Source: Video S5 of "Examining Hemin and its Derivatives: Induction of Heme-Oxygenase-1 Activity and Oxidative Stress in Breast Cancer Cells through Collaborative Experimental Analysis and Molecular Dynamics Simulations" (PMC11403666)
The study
The authors treat MDA-MB-231 human triple-negative breast cancer cells with hemin or one of two conjugates, hemin-tyrosine (H-Tyros) and hemin-styrene (H-Styr), and compare cell migration, heme oxygenase-1, apoptosis markers, mitochondrial function and reactive oxygen species.

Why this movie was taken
It is one of a set of scratch (wound healing) assays covering untreated cells and each compound at 4 and 8 µM. Cells were seeded around a silicone insert, which was removed after 24 h to leave a cell-free gap; the compound was then added in serum-free medium. One panel, greyscale, IncuCyte live imaging, no fluorescent marker described. One image per hour; the printed clock runs from 0 h to 23 h. Scale bar 800 µm; field 2.75 x 2.44 mm.

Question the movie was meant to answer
How do the cells and the area of the gap behave over about a day in 8 µM H-Styr?

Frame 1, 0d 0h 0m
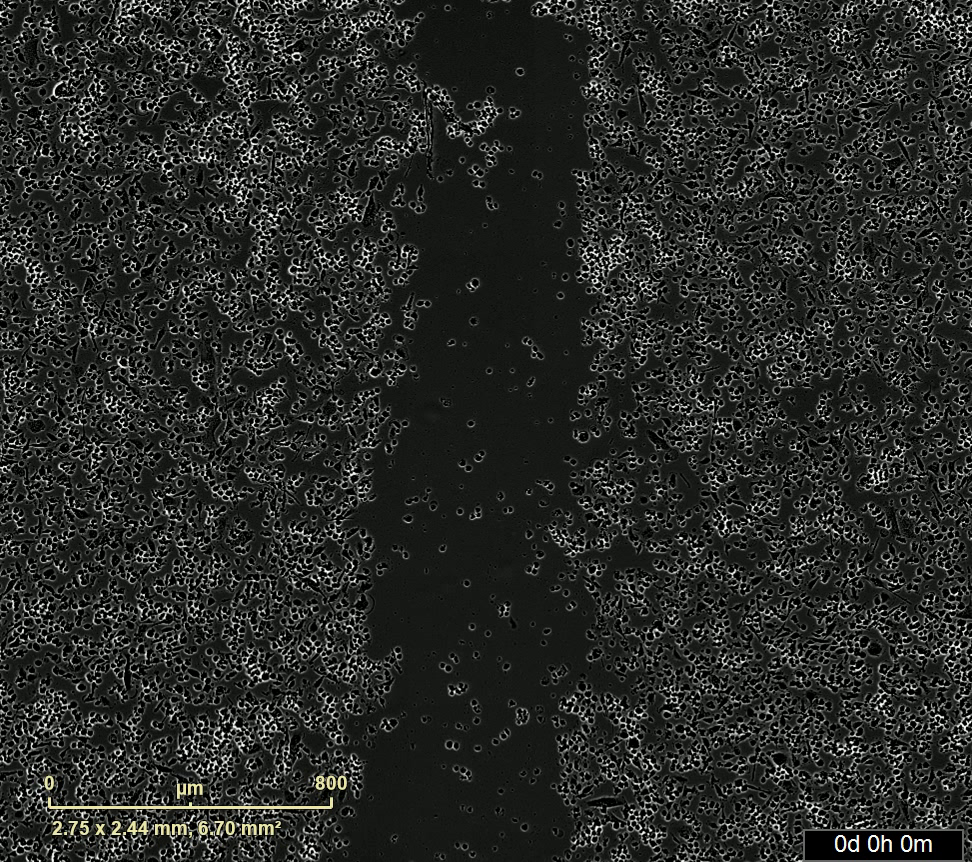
Two sheets of MDA-MB-231 cells face each other across a strip of bare substrate left by the insert, roughly 450-550 µm wide over most of its length. In other work, these mesenchymal-like breast cancer cells usually spread into spindles and crawl largely as individuals, because they have little E-cadherin to hold them together. Actin-driven protrusions at the front, new integrin adhesions and myosin contraction at the rear normally carry edge cells into free space. Serum-free medium limits proliferation, so closure should mainly report motility. The experiment asks whether 8 µM H-Styr alters that movement; as a hemin conjugate it could act through heme oxygenase-1, redox balance or mitochondrial energy supply, none of which this label-free movie reports.

At 0 h the sheets are crowded but not sealed, with small cell-free patches among the cells. Most cells are compact and rounded with bright phase halos, and only a minority are elongated, so much of the population appears poorly spread. Crowding, the medium change, insert removal or very early compound exposure could each contribute; one frame cannot separate them. The margins are ragged: a chain of round cells hangs into the gap beside a straight strand on the left margin, probably sheet edge torn when the insert was lifted. Other round cells, singly or in small clusters, already lie in the gap and were probably displaced in the same way rather than migrating there; whether they are attached or alive is unknown.

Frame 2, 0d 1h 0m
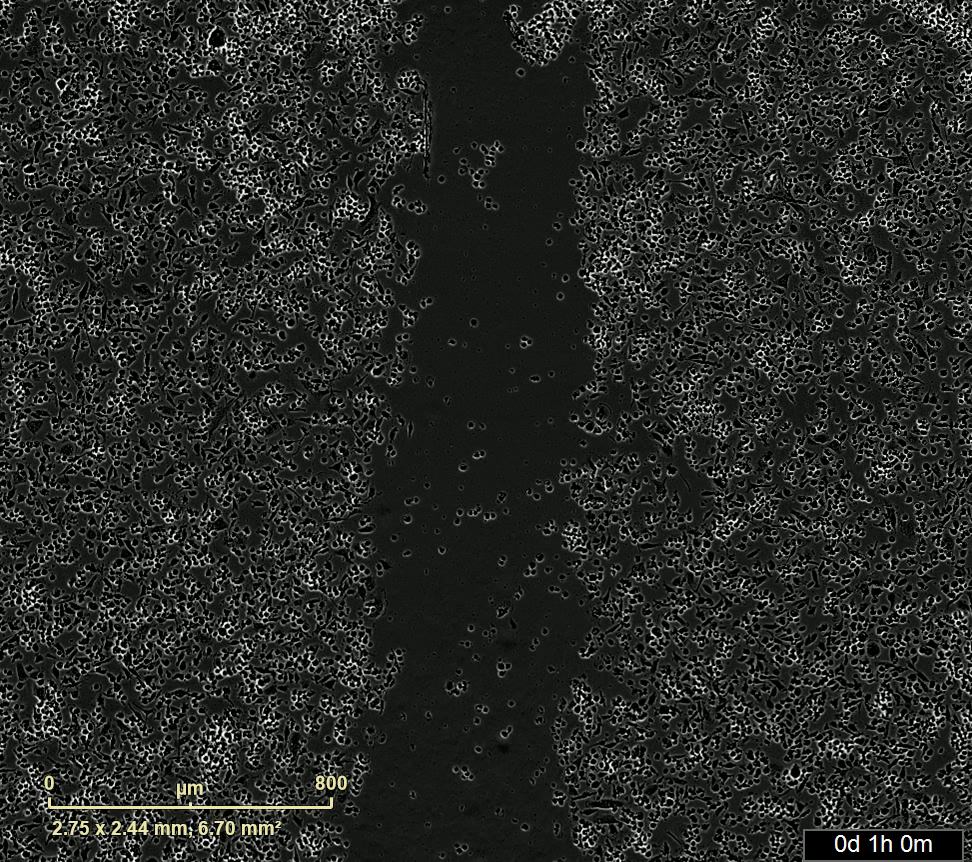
In the first hour the cells loosen and rearrange within their sheets, but they do not yet advance. Both margins stay close to their starting lines, while round cells behind them regroup into clumps and more dark, elongated cells show between them. The attached cells are probably re-extending protrusions and forming new adhesions, with poorly attached cells lying on or among them.

Several scattered cells in the gap hold their positions, including the group near the upper left margin, so at least some are probably stuck to the substrate. The chain of round cells just above that group has gone, whereas a compact raft about 200 µm across now projects into the gap from the top of the right-hand sheet. A shift of that size and cohesion suggests passive drift or detachment by fluid movement rather than crawling, since these cells usually migrate singly at tens of micrometres per hour. Nothing yet separates a drug effect from the disturbance of handling.

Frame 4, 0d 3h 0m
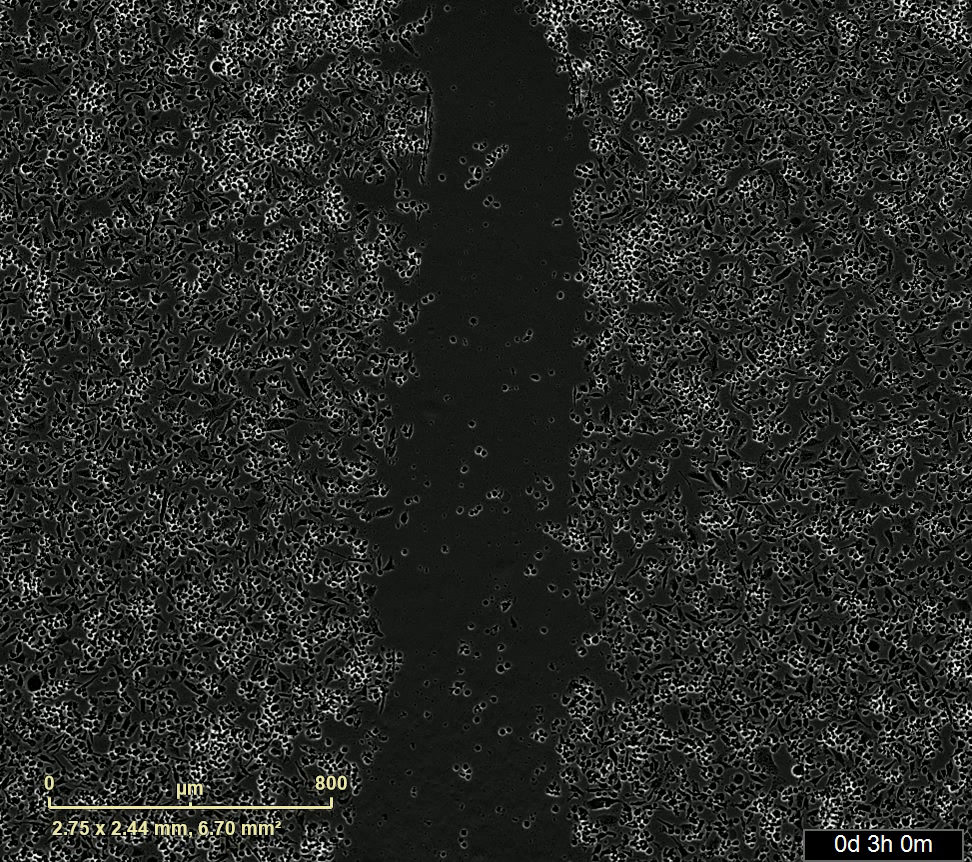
Cells inside the sheets are now spreading and polarising, but this has not become a directed advance. More dark spindles lie between the round clusters on both sides, especially in the left-hand sheet, which suggests that attached cells are building adhesions and extending actin-based protrusions. Bright, round cells remain abundant, so recovery is uneven.

Both margins stay largely where they were. A few elongated cells sit just ahead of the left margin at mid-height, and a notch in the right margin has filled, while a bare pocket has opened just behind the upper left margin. Cells are redistributing locally rather than moving together into the gap. The raft at the top of the right-hand sheet is still in the gap at 2 h, with a dark strand along its edge, and by 3 h strand and cells lie folded against the right margin. A whole piece that swings back in an hour was loosely tethered and carried passively.

Most scattered gap cells remain round and near their earlier places, so they are at least loosely held, but none is visibly migrating. A lag of a few hours is plausible after handling, so it cannot yet be attributed to H-Styr.

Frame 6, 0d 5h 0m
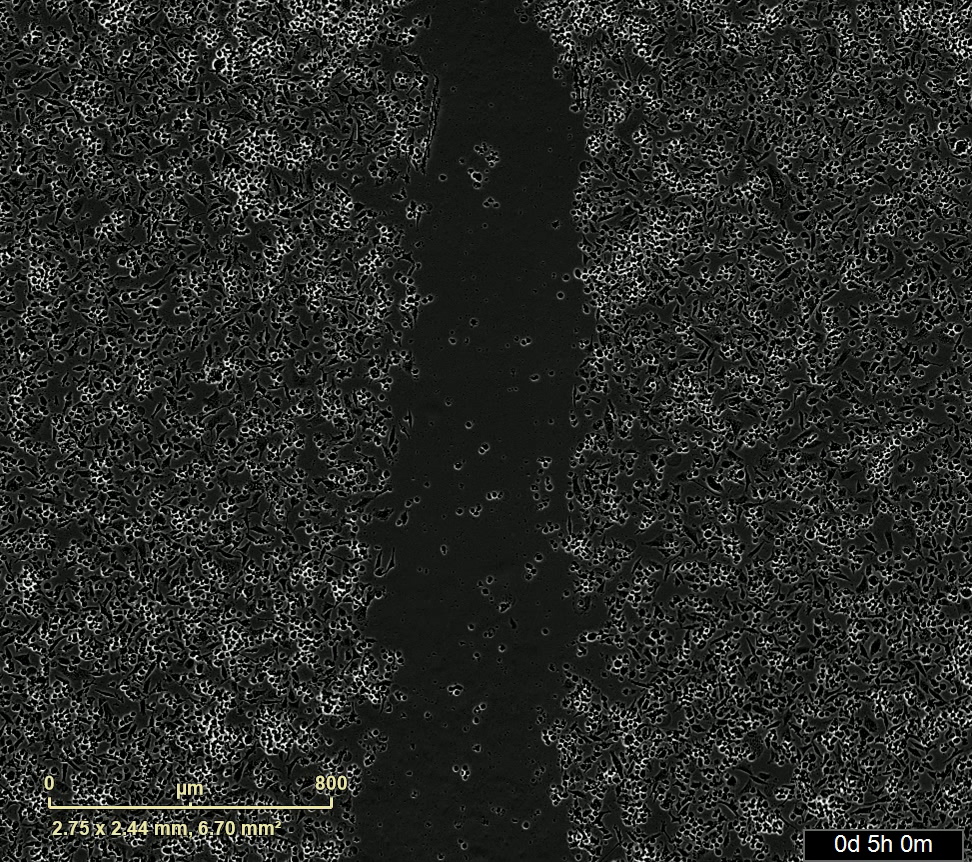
The cells keep spreading and changing shape, but little of this motility becomes net movement into the gap. Spindles and flattened cells are now clearer in the right-hand sheet as well as the left, so attached cells on both sides can still remodel actin and adhesions in H-Styr. The bright round clusters among them shift hour by hour, consistent with loosely held cells being carried or jostled by neighbours.

At the left margin, the elongated cells just ahead of the sheet at mid-height stay almost in place while putting out long, thin processes. Many lie along the edge rather than pointing across the gap, so they have polarised without a shared forward direction. Both margins remain close to their 3 h positions.

The gap cells mostly stay round, and the upper group has drawn from a short chain into a compact cluster. In the companion movie of untreated cells, the gap has already narrowed by about 40 µm at this time, so recovery from insert removal alone does not account for the stall. Weak adhesion or the compound are better candidates, though one well per condition cannot exclude chance.

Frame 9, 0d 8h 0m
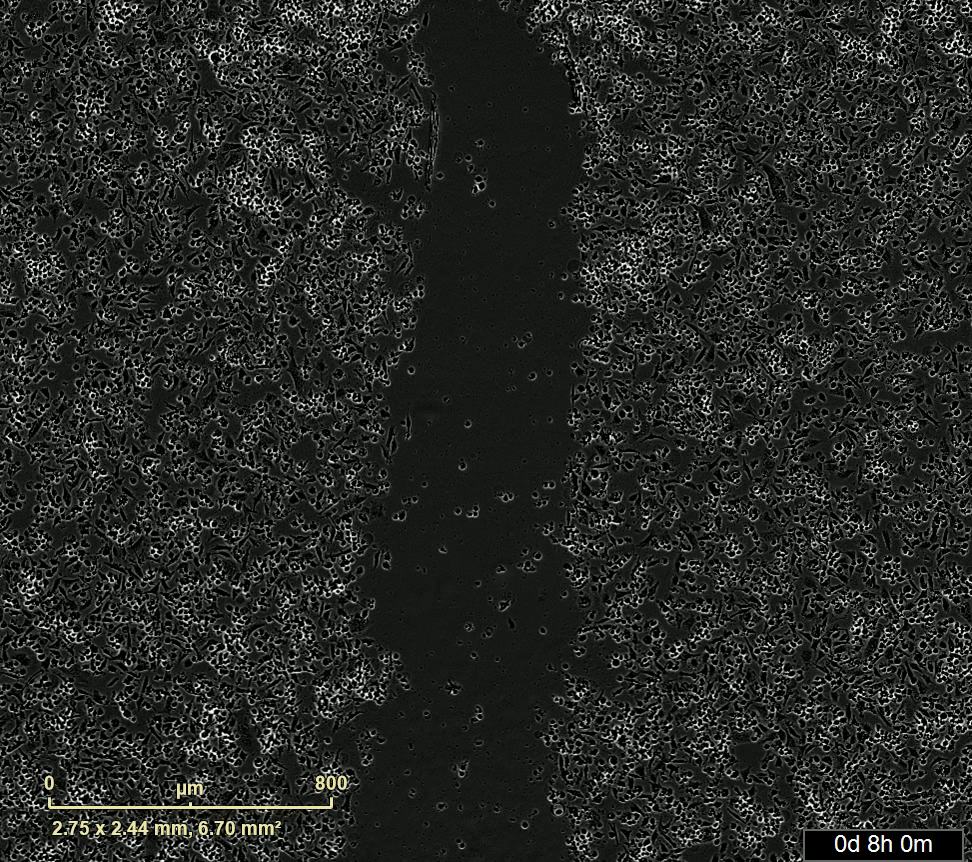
The cells are now losing motility, and protrusion does not become sustained invasion: both margins lie near their 5 h positions and the gap remains close to 480 µm wide on average. At the lower left margin, an edge cell draws out a long process at 6 h, but by 7 h only compact, rounded cells occupy that spot. It probably lost adhesion or retracted the protrusion through actomyosin contraction, though it could also have moved away. Higher up, spindles still lie along the edge rather than across the gap.

Behind the front, round clusters still regroup, but less from hour to hour: the similarity of successive images of the sheets has risen from about 0.3 at the start to nearly 0.5, while untreated cells stay near 0.2. A few cells at the right margin also develop a faint, swollen bubble about 30 µm across, probably a large membrane bleb and perhaps an early sign of injury.

The upper gap group has thinned to a few cells, so attachment there is weak. Untreated cells have narrowed their gap by about 60 µm by now. Neither handling nor medium shared with that well readily explains the stall, which makes an effect of H-Styr likelier.

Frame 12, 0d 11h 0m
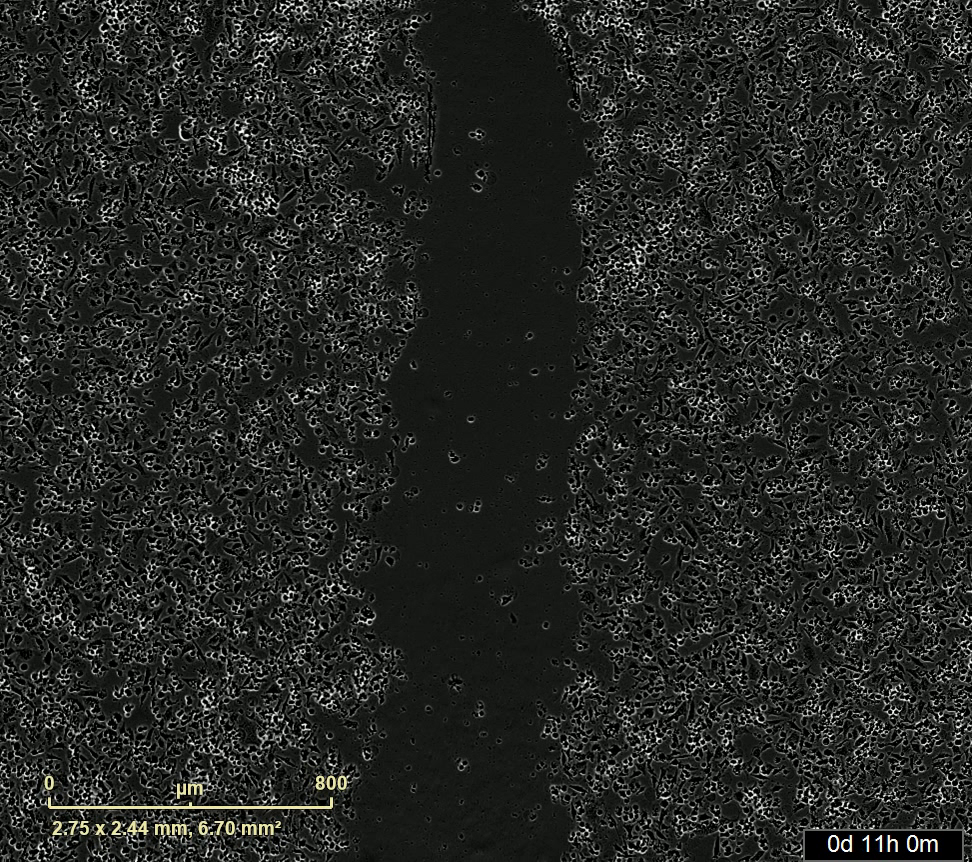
The cells are slowing and rounding up without having advanced. Both margins lie close to their 8 h positions, with no spindle bridging the gap or leading others across. The elongated cells ahead of the left margin at mid-height, which had held their shape since about 3 h, are still drawn out at 9 h, but by 11 h most have become compact. Probably they retracted and lost adhesion. Several cells at this edge now carry pale, swollen bubbles, which suggests membrane damage rather than simple retraction.

At the upper left margin, a strand about 250 µm long, in place since 0 h, swings into the gap at 9 h and lies back along the edge by 10 h. A swing that fast and reversible suggests a loosely tethered strip of cells or matrix rather than crawling.

Some round gap cells disappear while others stay, so attachment there is mixed. Within the sheets, spindles remain, but the cell pattern changes far less each hour than in untreated cells, which by 11 h have narrowed their gap by about 80 µm. Motility is therefore failing across the population, not only at the front. Serum withdrawal shared with the untreated well would not explain this difference; injury by H-Styr is the likelier reading, though viability is not measured.

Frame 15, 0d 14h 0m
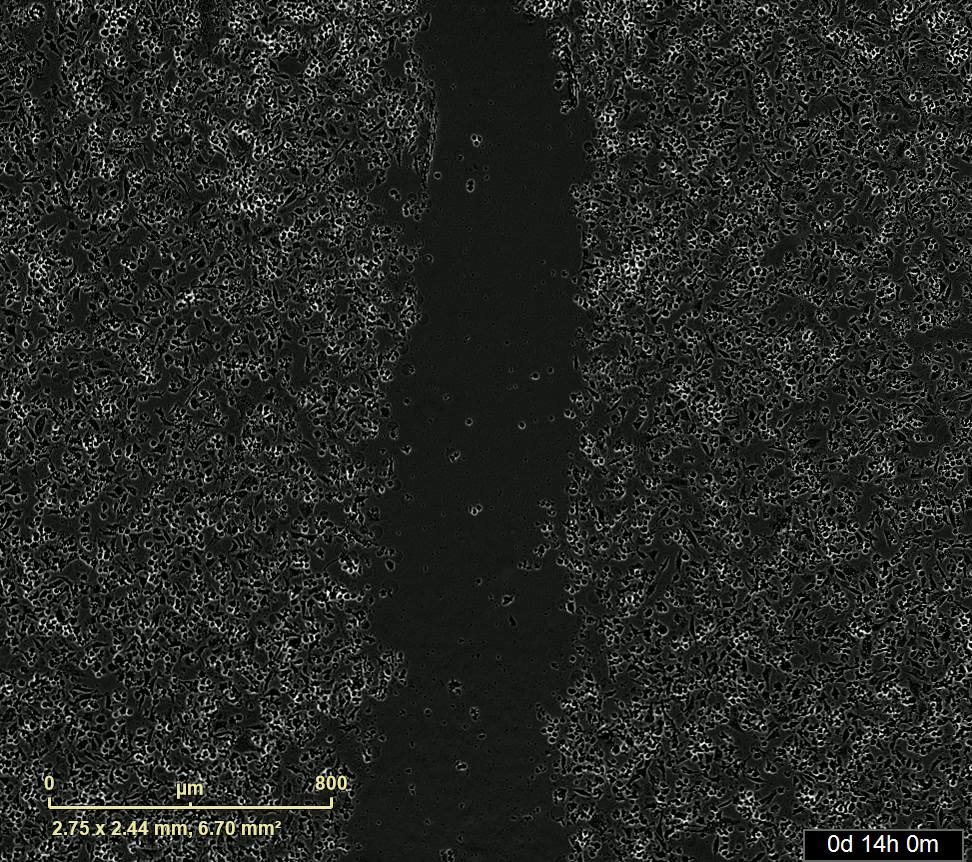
The sheets are coming to rest as their cells round up. Spindles become scarcer between 11 and 14 h, falling from about 14% to 10% of measurable cell outlines, and most clusters stay recognisable from one hour to the next. Neither margin moves, and the gap stays near 480 µm on average. Free space beside the cells is not being used, so the failure is no longer only of outward direction; cell movement itself is being lost. Untreated cells at this time still rearrange every hour and keep their spindles.

More cells at the margins now consist of a small dark body beside a pale bubble some 30-40 µm across. In other cell lines, large persistent blebs and swelling in cells that stay attached mark lytic death (PMC6994697), so some of these cells are probably dying, although no viability marker is present.

In the lower gap, a dark irregular body and a slender one beside it keep almost the same places and outlines throughout. They are stuck down, but such fixed shapes could equally be dead cells or remnants, so they say little about migration. Some round cells nearby vanish or appear at new spots, which fits loose cells drifting. At the upper right margin, the narrow folded strip becomes more ragged, and a swollen cell appears at its edge.

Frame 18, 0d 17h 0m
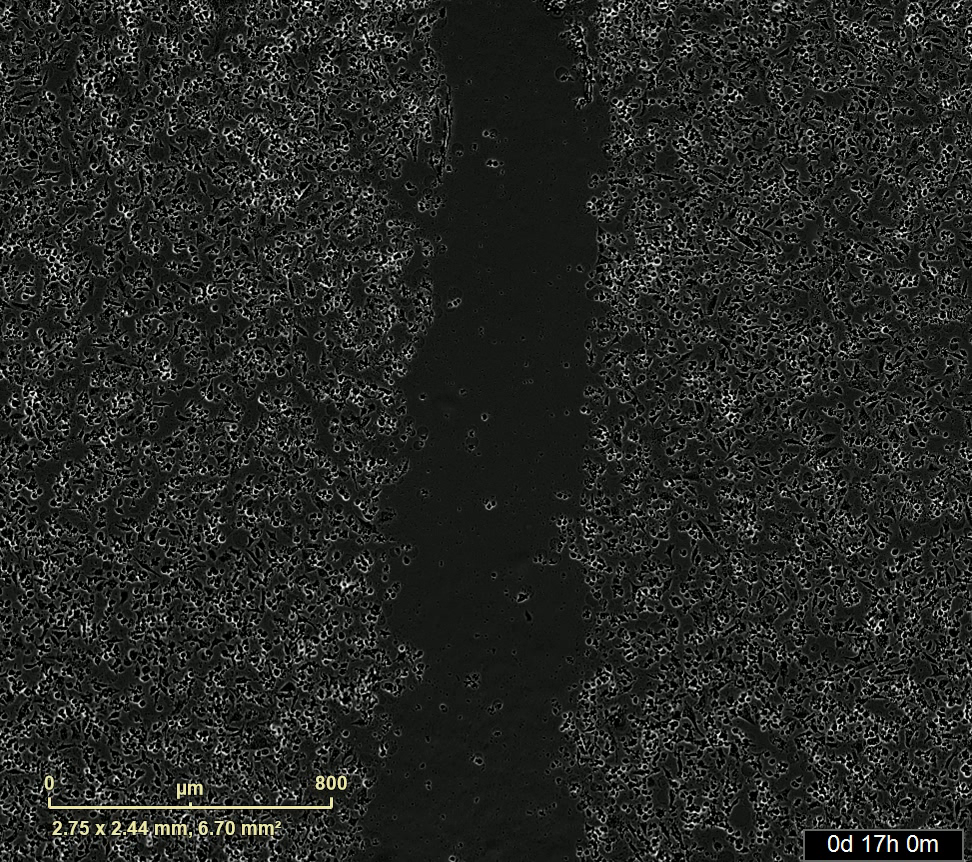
The cells do not invade and barely rearrange. The left margin seems to step forward at 17 h, but the right margin and the gap cells shift the same way by about 45 µm, so the field of view moved and the sheet did not. Measured between margins, the gap stays near its 14 h width.

The dark irregular body and its slender neighbour in the lower gap keep their spacing and shapes through this shift, which makes them useful landmarks whether or not they are alive. By contrast, the lower of two small round pairs in the upper gap moves some 45-50 µm toward the other between 15 and 16 h, along the gap rather than across it. Being rounded, it probably drifted or rolled. One cell of the upper pair has swollen into a pale bubble with a small dark remnant by 17 h.

A few spindles persist in the sheets, but successive hourly images are now about three times as similar as in untreated cells. Actin-driven remodelling has probably almost stopped in most cells. Loss of viability or of energy supply would explain a halt inside the sheets as well as at the edge better than a specific defect in traction or polarity, but the movie measures neither.

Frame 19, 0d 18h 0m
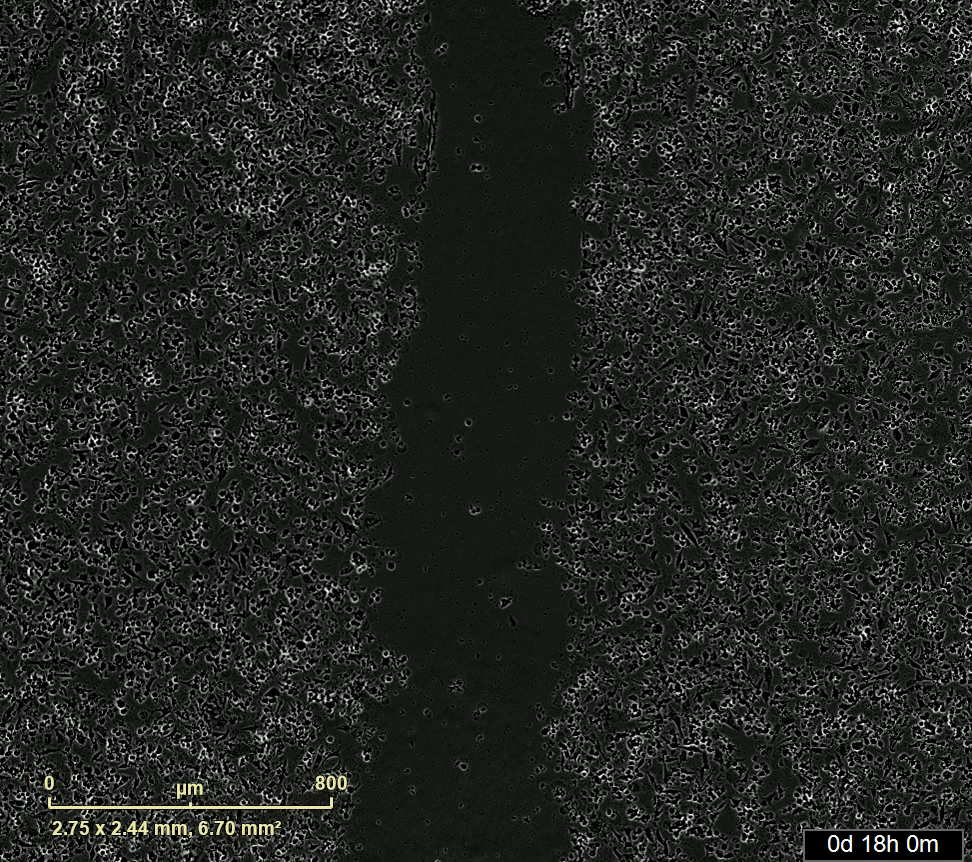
The sheets are nearly still. The field has shifted back by about 45 µm, carrying both margins and the dark irregular body in the lower gap together. Relative to that body and its slender neighbour, the margins hold their positions, so the apparent retreat on the left is not contraction of the sheet.

Remains in the gap behave in two ways. The lower pair and several round bodies around them keep their spacing, so they are stuck down without crawling. In the upper gap, the lower pair holds still and the swollen cell above it also keeps its place, while a bright round cell appears about 60 µm farther along. This is probably the swollen cell's former partner, which detached and rolled. A pair near the left margin disappears and another appears higher up, which fits loose cells detaching and resettling.

Within the sheets, the clusters are largely the same as an hour earlier and only scattered spindles remain. Untreated cells have by now narrowed their gap by about 100 µm. Eighteen hours without advance, together with the loss of movement inside the sheets, make a lasting failure of the cells likelier than a delay; toxicity is the most economical explanation but is not measured here.

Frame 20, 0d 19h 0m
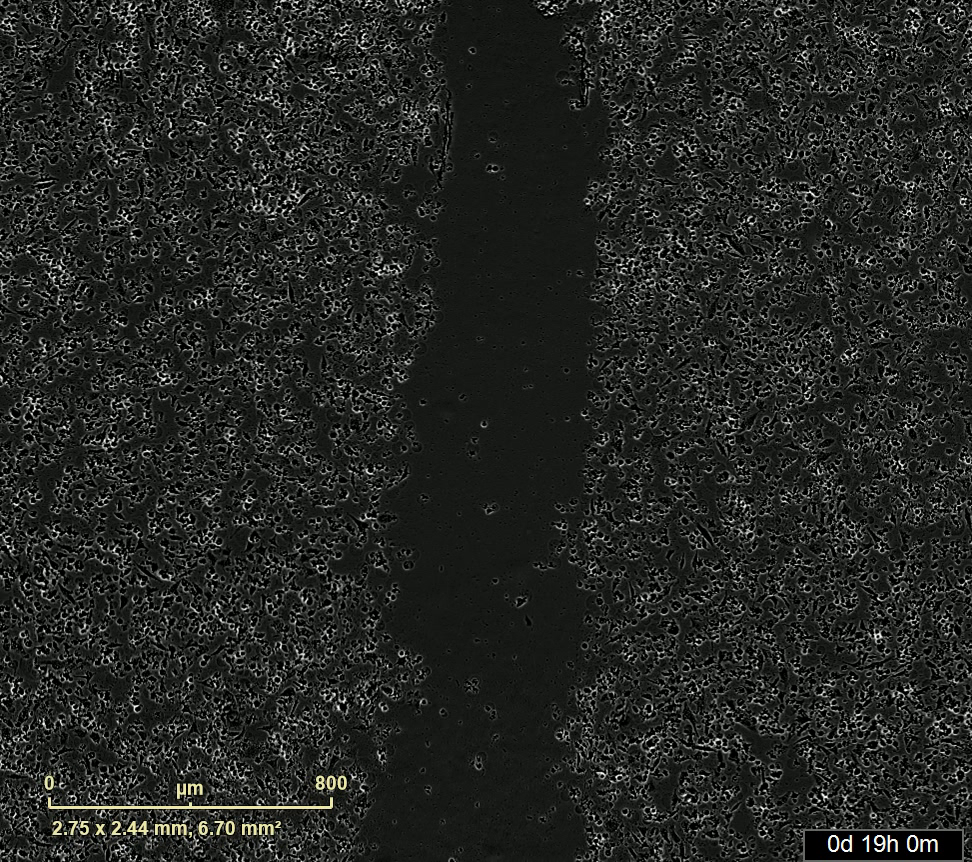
The sheets remain still. Cells across the whole field appear to step about 45 µm sideways, including the stationary pair in the lower gap, so this is another field shift; relative to that pair, neither margin has gained ground.

The upper gap shows the difference between detached and stuck cells. The bright round cell that lay about 140 µm from the lower pair is gone, and has probably floated off or settled elsewhere. The swollen cell between them, a pale bubble with a dark fragment about 85 µm from the pair, stays exactly where it was at 17 and 18 h. An unchanging remnant of this kind looks like a dead cell still held to the substrate. The pair higher up is also gone, with only one round cell near its former place.

In the sheets, most round cells and clusters keep their positions, and many look smaller and more broken in outline than untreated cells, which remain smooth, strongly refractile and mobile. Widespread injury is therefore probable. Untreated cells still move at this time, so serum withdrawal shared by both wells would not explain it; whether death is apoptotic or lytic is not shown.

